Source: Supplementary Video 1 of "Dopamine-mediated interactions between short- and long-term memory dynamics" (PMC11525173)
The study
The authors optically record the membrane voltage of dopamine neurons and mushroom body output neurons (MBONs) in head-fixed adult female Drosophila, mostly around odour conditioning.

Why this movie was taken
It illustrates the recording method. Top left: fluorescence of the voltage indicator Ace2N-mNeon-v2 in a pair of MBON-γ1pedc>α/β neurons, one per hemisphere (green box, right hemisphere; orange box, left; bar 20 µm). Bottom left: the fly on a trackball under the objective, filmed simultaneously (bar 500 µm). Top right: fluorescence traces and spike rasters for each hemisphere (RH green, LH orange; the scale is labelled -2% ΔF/F, as the indicator is negative-polarity). Bottom right: forward speed (white) and rotational speed (red, towards right; cyan, towards left). Voltage was imaged at 500 fps and subsampled to play with the 30 fps behaviour film. The yellow dashed line probably marks the current time (not stated). The caption mentions no odour or shock. The driver line is not given.

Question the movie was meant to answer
Can voltage activity of these two neurons be recorded in a behaving fly, and what do the neurons and the fly do over time?

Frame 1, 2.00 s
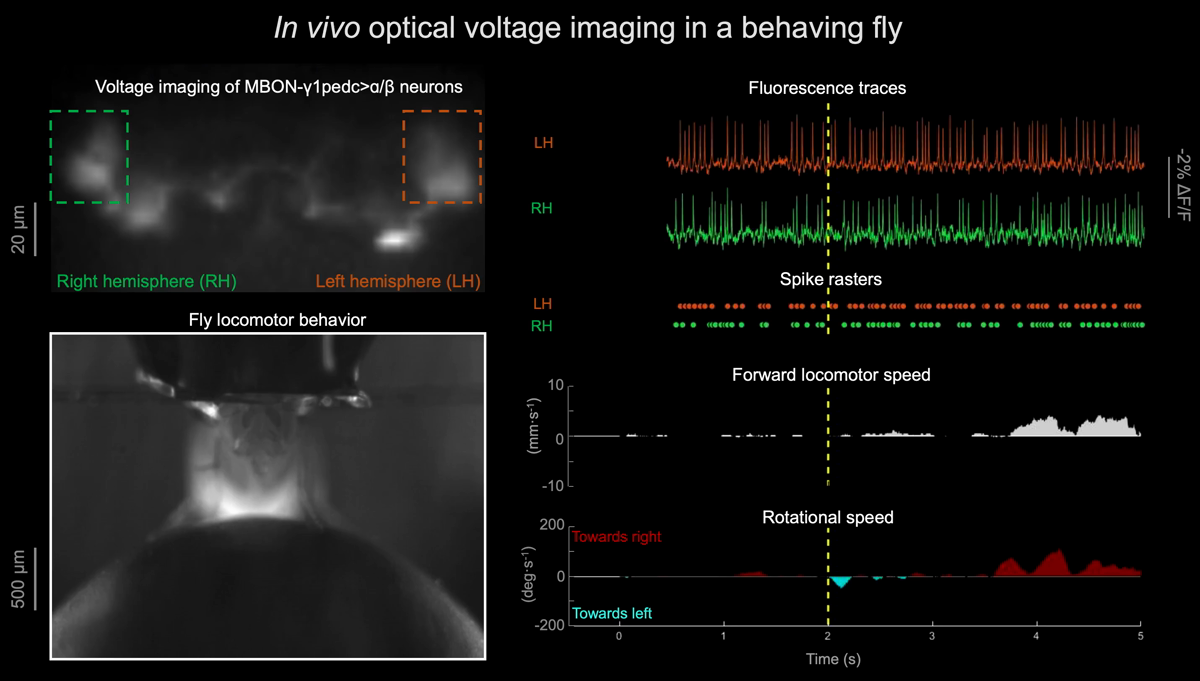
The two MBON-γ1pedc>α/β neurons, one per hemisphere, are firing spontaneously in an awake, nearly stationary fly. Each is known to be a GABAergic output neuron that pools cholinergic input from many Kenyon cells in the γ1 and peduncle compartment and inhibits other mushroom body output pathways. In other work, punishment-activated PPL1 dopamine neurons depress these Kenyon cell synapses when odour and shock coincide, weakening the neuron's odour response and tipping the fly toward avoidance. No odour or shock is mentioned here, so the recording probes baseline firing and whether it varies with movement.

Ace2N-mNeon-v2 dims when the membrane depolarizes, so spikes point upward on the inverted ΔF/F scale. It labels neurites in both boxed regions and fainter processes crossing between them; these probably include axons, since each neuron is known to send its axon to the α/β lobes of both hemispheres and to the opposite peduncle (PMC4273437). Each neuron fires roughly 10–15 spikes per second in irregular clusters. Two pauses are shared, but many spikes have no partner across the midline, so common input or coupling is possible but unproven.

The fly has made almost no forward progress, only one slight rightward turn, and a brief leftward turn begins now. The voltage traces in this frame start about half a second later than the behaviour traces, so they show firing near rest but not its exact timing against movement.

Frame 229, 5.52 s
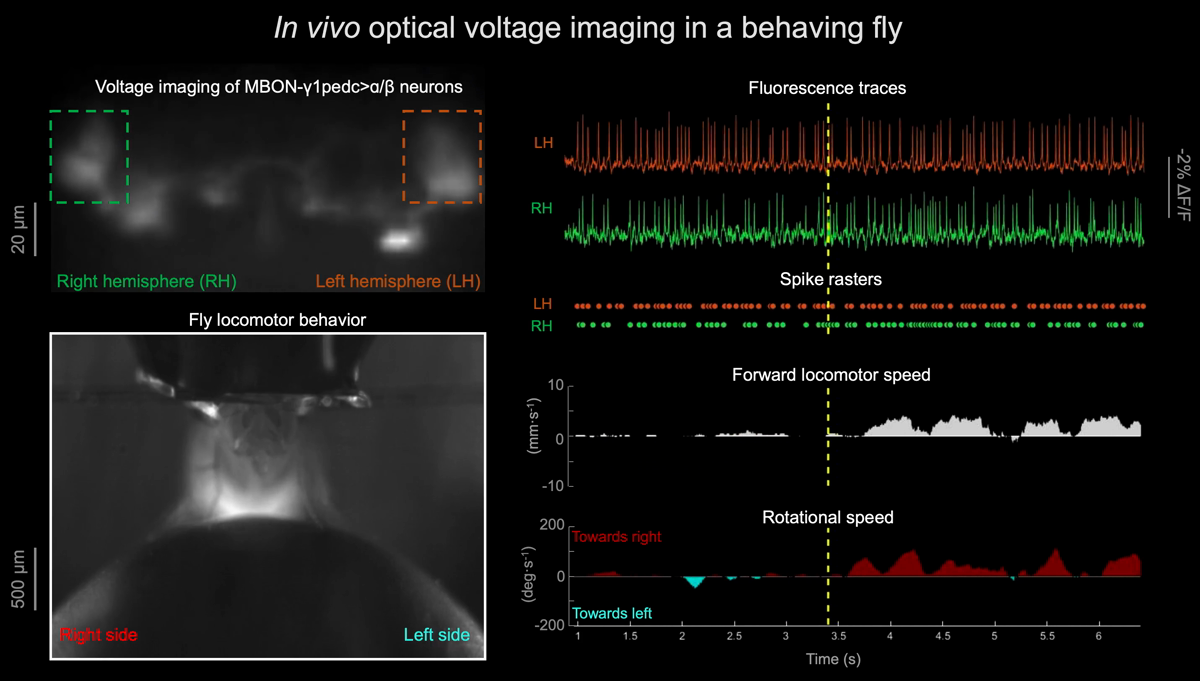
Both MBON-γ1pedc>α/β neurons keep firing while the fly stays close to rest, so their baseline output continues without sustained walking. Playback restarts near 0 s and has reached about 3.4 s on the trace clock. Over this stretch the left neuron averages about 15 spikes per second and the right about 11–12. The fly makes only a faint rightward turn, a brief leftward turn near 2.1 s and a slow creep under about 1 mm/s.

Twice the neurons fall silent almost together, from about 0.6 to 0.75 s and from about 0.85 to 1.05 s, with a short spike group in both between the pauses. The ball is motionless at both times and the fly barely moves, so a change in locomotion is not needed to interrupt the pair. A brief shared inhibition or a dip in Kenyon cell drive on both sides is plausible, although short gaps also arise by chance in irregular firing.

The small turns and the creep bring no clear burst. The right neuron pauses for about 0.2 s near 2.55 and 3.1 s while the left continues, so the two cells also stop separately.

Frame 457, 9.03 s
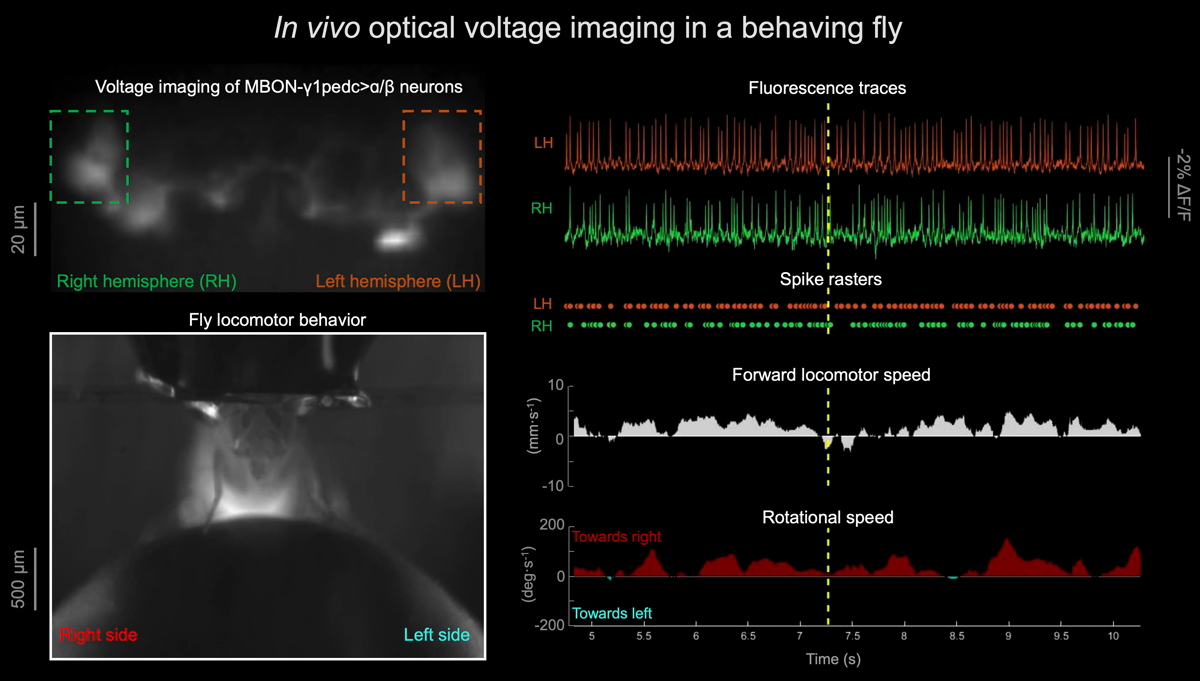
The fly shifts from near-rest to intermittent walking, while both MBON-γ1pedc>α/β neurons keep firing with at most a modest change in rate. From about 3.7 to 7.1 s on the trace clock, it walks forward in four bouts at roughly 3–4 mm/s, turning almost entirely to the right. It then stalls and steps backward briefly at the current time.

The right neuron averages about 15–16 spikes per second across these bouts, up from about 12 at rest; the left changes little, from about 15 to 16. The right neuron's densest stretch, near 26 per second, lasts only from about 4.25 to 4.6 s, as one turn ends and the second bout begins. Its rate then returns to about 15 while the fly still walks and turns right, with gaps of about 0.15 s near 5.45 and 6.05 s. Movement- or arousal-related input could raise firing slightly, and mushroom body dopamine neurons are known to carry locomotion-related signals (PMC8354444), but a burst this brief may be chance.

Ongoing Kenyon cell input, intrinsic excitability or both probably sustain the baseline. The two neurons' unequal timing argues against tight synchrony, but does not exclude shared input or weak, slower modulation by movement.

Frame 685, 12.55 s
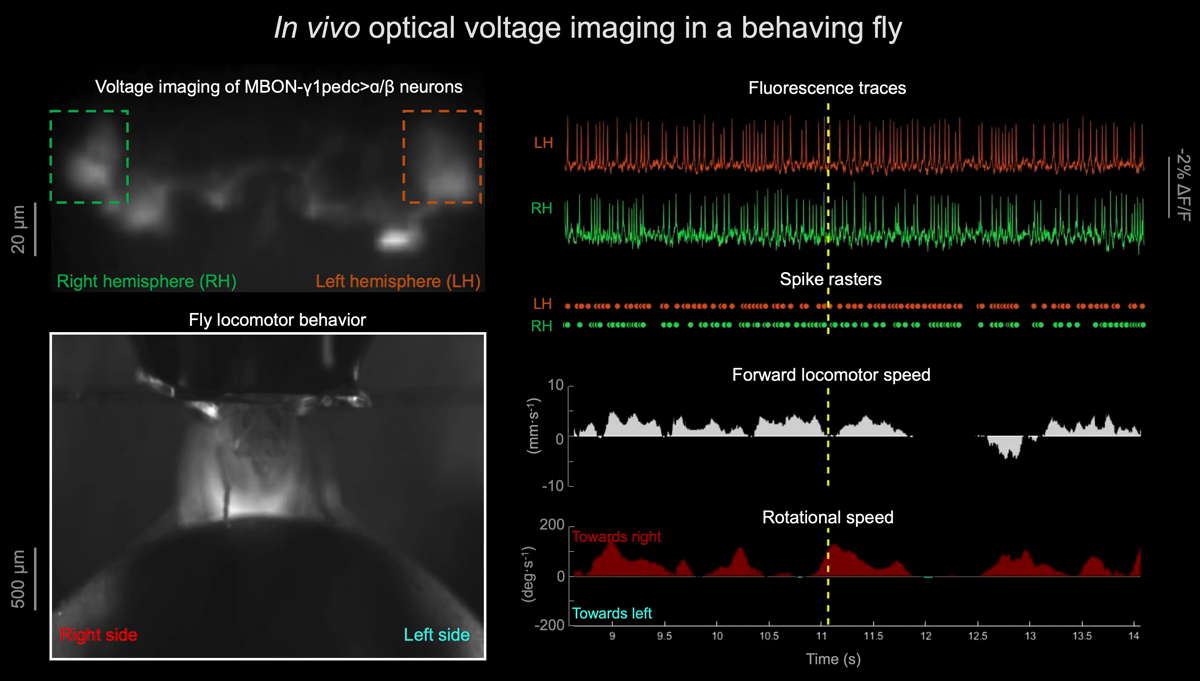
Both MBON-γ1pedc>α/β neurons keep up their irregular tonic firing while the fly, after a second brief backward step near 7.5 s on the trace clock, resumes forward walking in several bouts at roughly 3–5 mm/s. It turns right in repeated surges, the largest about 150°/s near 9 s. At the current time forward speed falls almost to zero as another right turn climbs past 100°/s, so the fly is nearly pivoting. Neither neuron shows a consistent burst or silence at these surges, so forward speed and turning do not obviously set their firing.

Just ahead of the line, the fly stands still from about 11.9 s. Both neurons first keep firing densely, then pause together for about 0.2 s near 12.4 s, shortly before it walks backward. Stillness alone therefore does not silence them. Shared inhibition or a drop in common Kenyon cell drive could produce this bilateral pause, but one example cannot tie it to reversal, especially as the earlier pause near backward steps involved only the right neuron.

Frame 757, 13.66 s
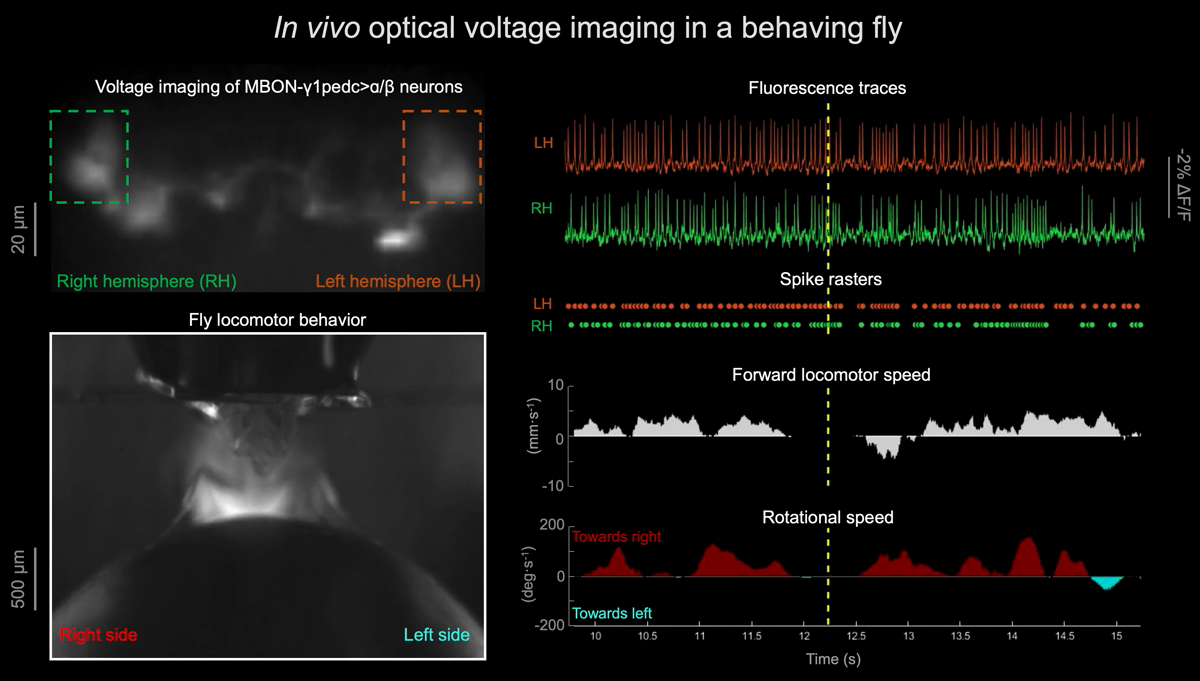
Both MBON-γ1pedc>α/β neurons carry their tonic firing straight through a walk-to-stop transition. From about 11.1 to 12.2 s on the trace clock, the fly finishes its right pivot, walks one bout at up to about 4 mm/s while turning slows, then halts near 11.9 s. Spiking does not fall at the halt: over the next 0.45 s each neuron averages about 20 spikes per second, against about 15–18 during the bout before. Loss of walking-related drive is therefore not enough to quiet them over these few hundred milliseconds.

The fly becomes truly immobile during this stop. In the film its legs hold one posture for about 0.7 s, then move again just at the current time. They freeze about 0.3 s before the ball's speed reaches zero, while the ball trace still shows walking, so film and speed traces are probably offset by roughly that much. The leg movement now visible therefore probably starts the next walking episode rather than being grooming on a still ball.

Sustained Kenyon cell input or intrinsic excitability could keep the neurons firing without leg movement.

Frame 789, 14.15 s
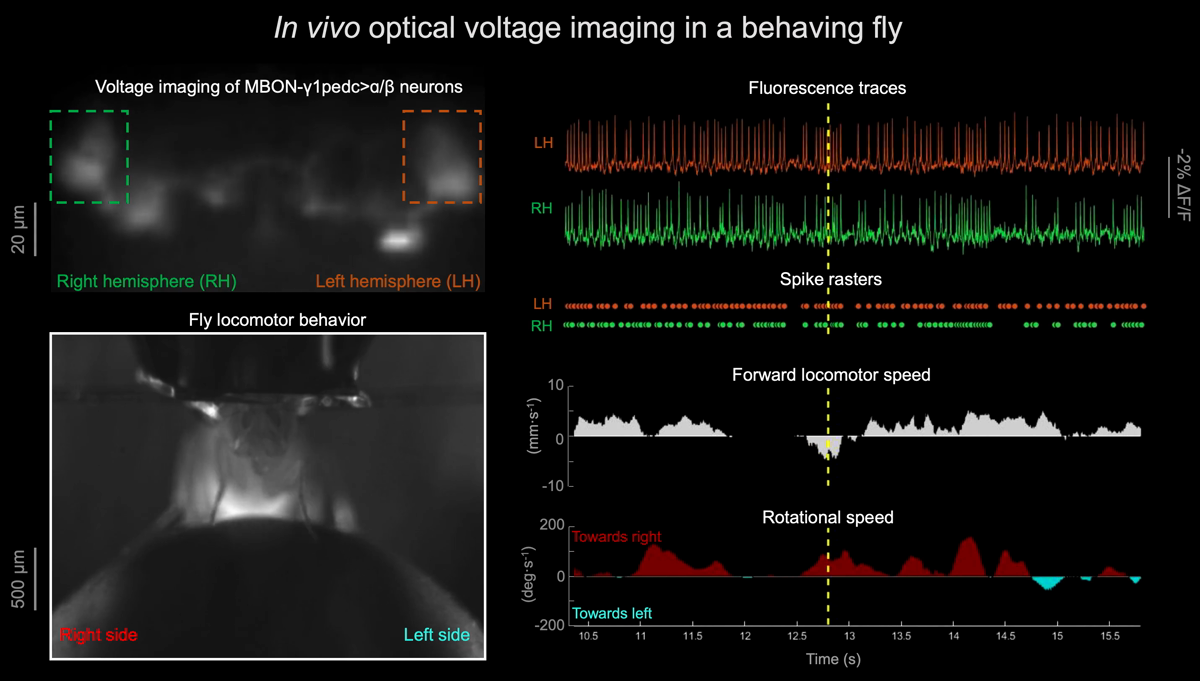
Both MBON-γ1pedc>α/β neurons fall silent together and recover as the fly goes from a halt into walking backward. On the trace clock they stop spiking near 12.36 s, while the ball is still, and resume near 12.55 s, each within about 20 ms of the other. The ball begins to move as firing returns, and the fly steps backward at up to about 4 mm/s while turning right at over 80°/s. Both neurons spike through this reversal, the left in a dense run, so walking backward does not itself silence them.

As plotted, the pause comes just before ball movement, so feedback from ball-moving steps is unlikely to have caused it. This order is uncertain, however, because film and traces disagree by about 0.3 s. A brief shared inhibition or a dip in Kenyon cell drive on both sides is plausible, perhaps linked to the change in motor state, although similar shared pauses near 0.7 and 0.95 s came while the fly stayed at rest. Resumed firing could reflect rebound or movement-related arousal, but from a single transition its alignment with movement onset may be coincidence.

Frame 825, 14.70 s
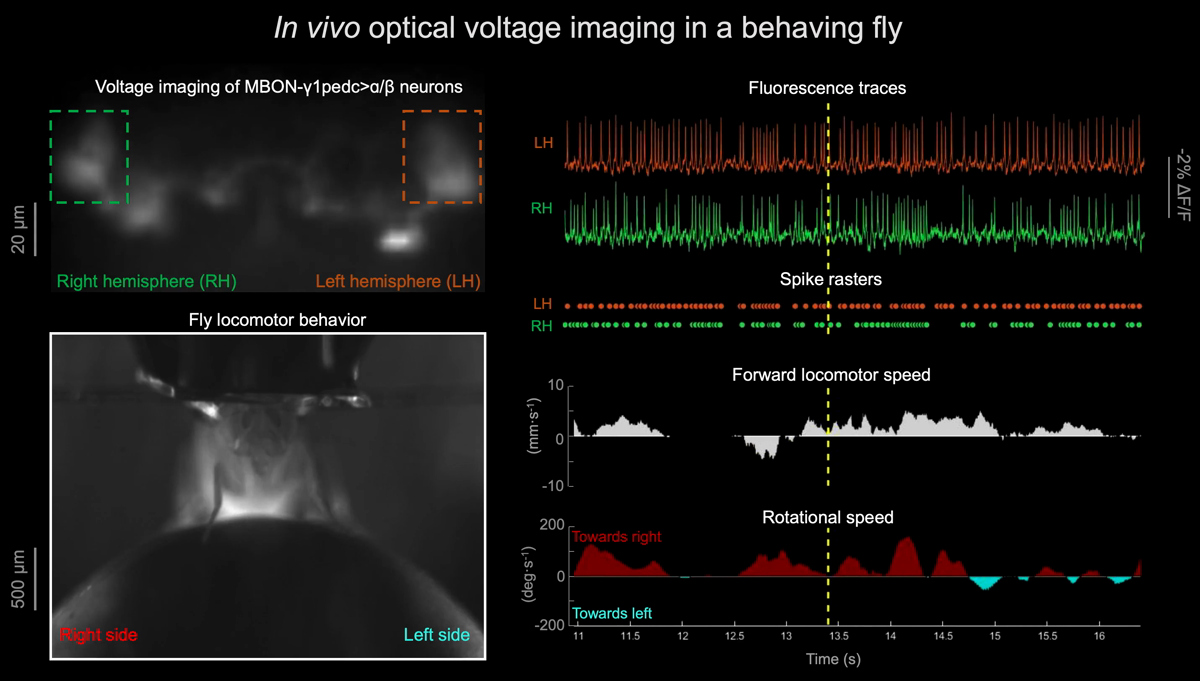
Both MBON-γ1pedc>α/β neurons pause together again as the fly switches from backward to forward walking. On the trace clock the backward bout ends near 12.95 s. Both neurons lack detected spikes from about 12.9 s for roughly 0.17 s, resuming by about 13.1 s, just before forward walking climbs to about 3 mm/s. The right turn is still near 100°/s when firing stops and fades almost to zero by 13.4 s, so this pause, unlike the one near 12.4 s, does not occur on a still ball.

Two bilateral pauses flanking one reversal add to the case for shared inhibition or a common dip in Kenyon cell drive. A tie to locomotor change is weaker: the halt at 11.9 s produced no pause, and the pair also paused together twice near 0.7 and 0.95 s with the ball motionless. Gaps this short can each arise by chance in irregular firing.

After resuming, both neurons fire in small, spaced clusters rather than a burst, so starting to walk forward does not by itself strongly excite them.

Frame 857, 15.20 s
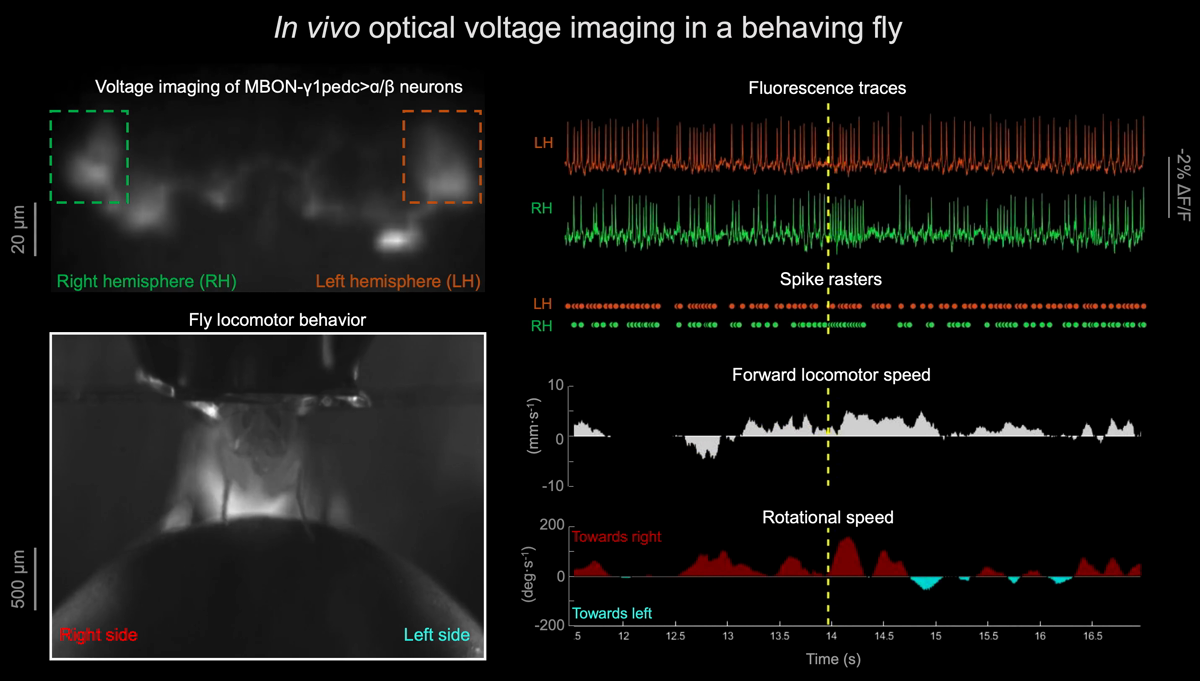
The right MBON-γ1pedc>α/β neuron moves into a denser firing state while its left partner continues at a more even pace, so the two hemispheres can change rate separately as the fly walks. On the trace clock, from about 13.4 to 14.0 s, the fly keeps moving forward at roughly 1–4 mm/s and makes a right turn peaking near 80°/s at about 13.6 s. The right neuron is silent from about 13.5 to 13.65 s, while that turn builds, and its spikes begin to crowd together only around and after the peak. They stay frequent when rotation drops close to zero near 13.9 s, so its rate does not simply follow turning speed.

Hemisphere-specific Kenyon cell input or slow changes in intrinsic excitability could explain the one-sided run. Since the left neuron spikes through the right neuron's gap, an inhibition common to both cells is an unlikely cause of that pause.

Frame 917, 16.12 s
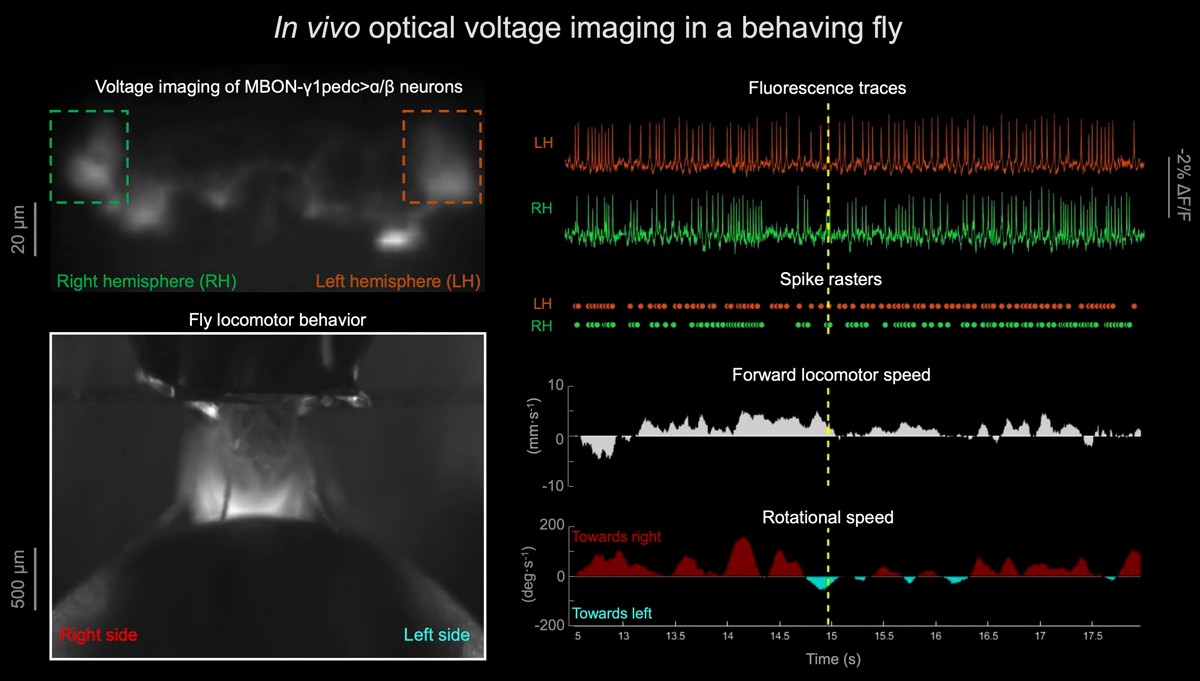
Both MBON-γ1pedc>α/β neurons stop firing almost together near 14.3 s on the trace clock, but the right stays silent far longer, while the fly keeps walking. The right neuron's dense run, about 24 spikes per second, lasts until then, through a right turn peaking near 150°/s. Its spikes are then absent for about 0.34 s, although forward speed stays at 3–4 mm/s and a second right turn reaches about 100°/s. Right turning thus coincides with opposite firing states, which argues against a simple turning code.

The left neuron pauses for about 0.14 s from the same moment, then spikes at wider intervals, near 10 per second, so the drop is partly shared, with the right neuron more strongly affected. Reduced Kenyon cell drive or common inhibition could affect both sides; spike-triggered afterhyperpolarization or adaptation after the dense run could prolong the right neuron's silence.

The right neuron resumes sparsely near 14.66 s, just before the fly turns left at up to about 50°/s and slows, but this single match may be chance.

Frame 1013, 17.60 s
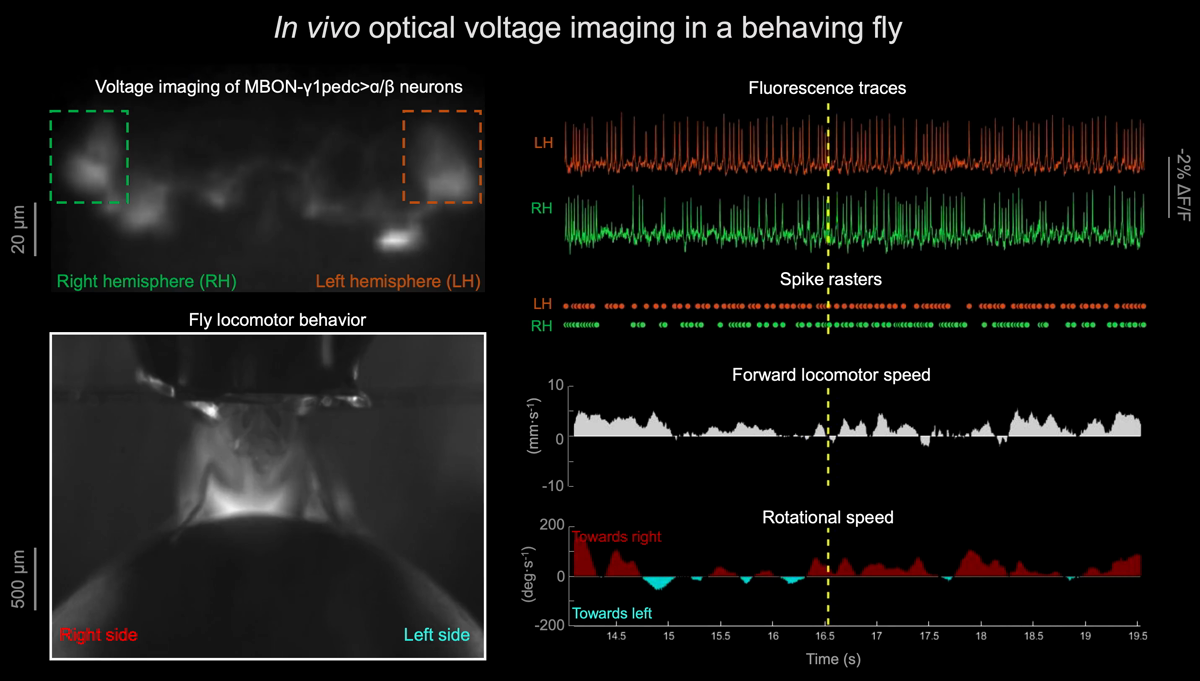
The right MBON-γ1pedc>α/β neuron climbs back from sparse to more frequent firing as the fly slows, so its recovery does not need faster walking. On the trace clock the fly nearly stops around 15.1 s, walks at only about 1–3 mm/s from 15.3 to 16.0 s, then nearly stops again. The right neuron fires in small groups separated by gaps until about 15.5 s and more continuously afterwards. It pauses once more for about 0.15 s near 16.15 s, during the second near-stop and a slight left turn, while the left neuron keeps spiking. The left neuron as a whole also fires more closely than it did just before 15 s, so part of the recovery may be shared.

A small left turn near 15.75 s and a right turn of about 70°/s near 16.4 s interrupt neither neuron. Sparse right-side firing and left turning therefore still match only occasionally.

The gradual return probably reflects renewed Kenyon cell drive or fading adaptation after the earlier dense run. A brief afterhyperpolarization alone would fit less well, because sparse firing outlasted the silence by nearly a second.

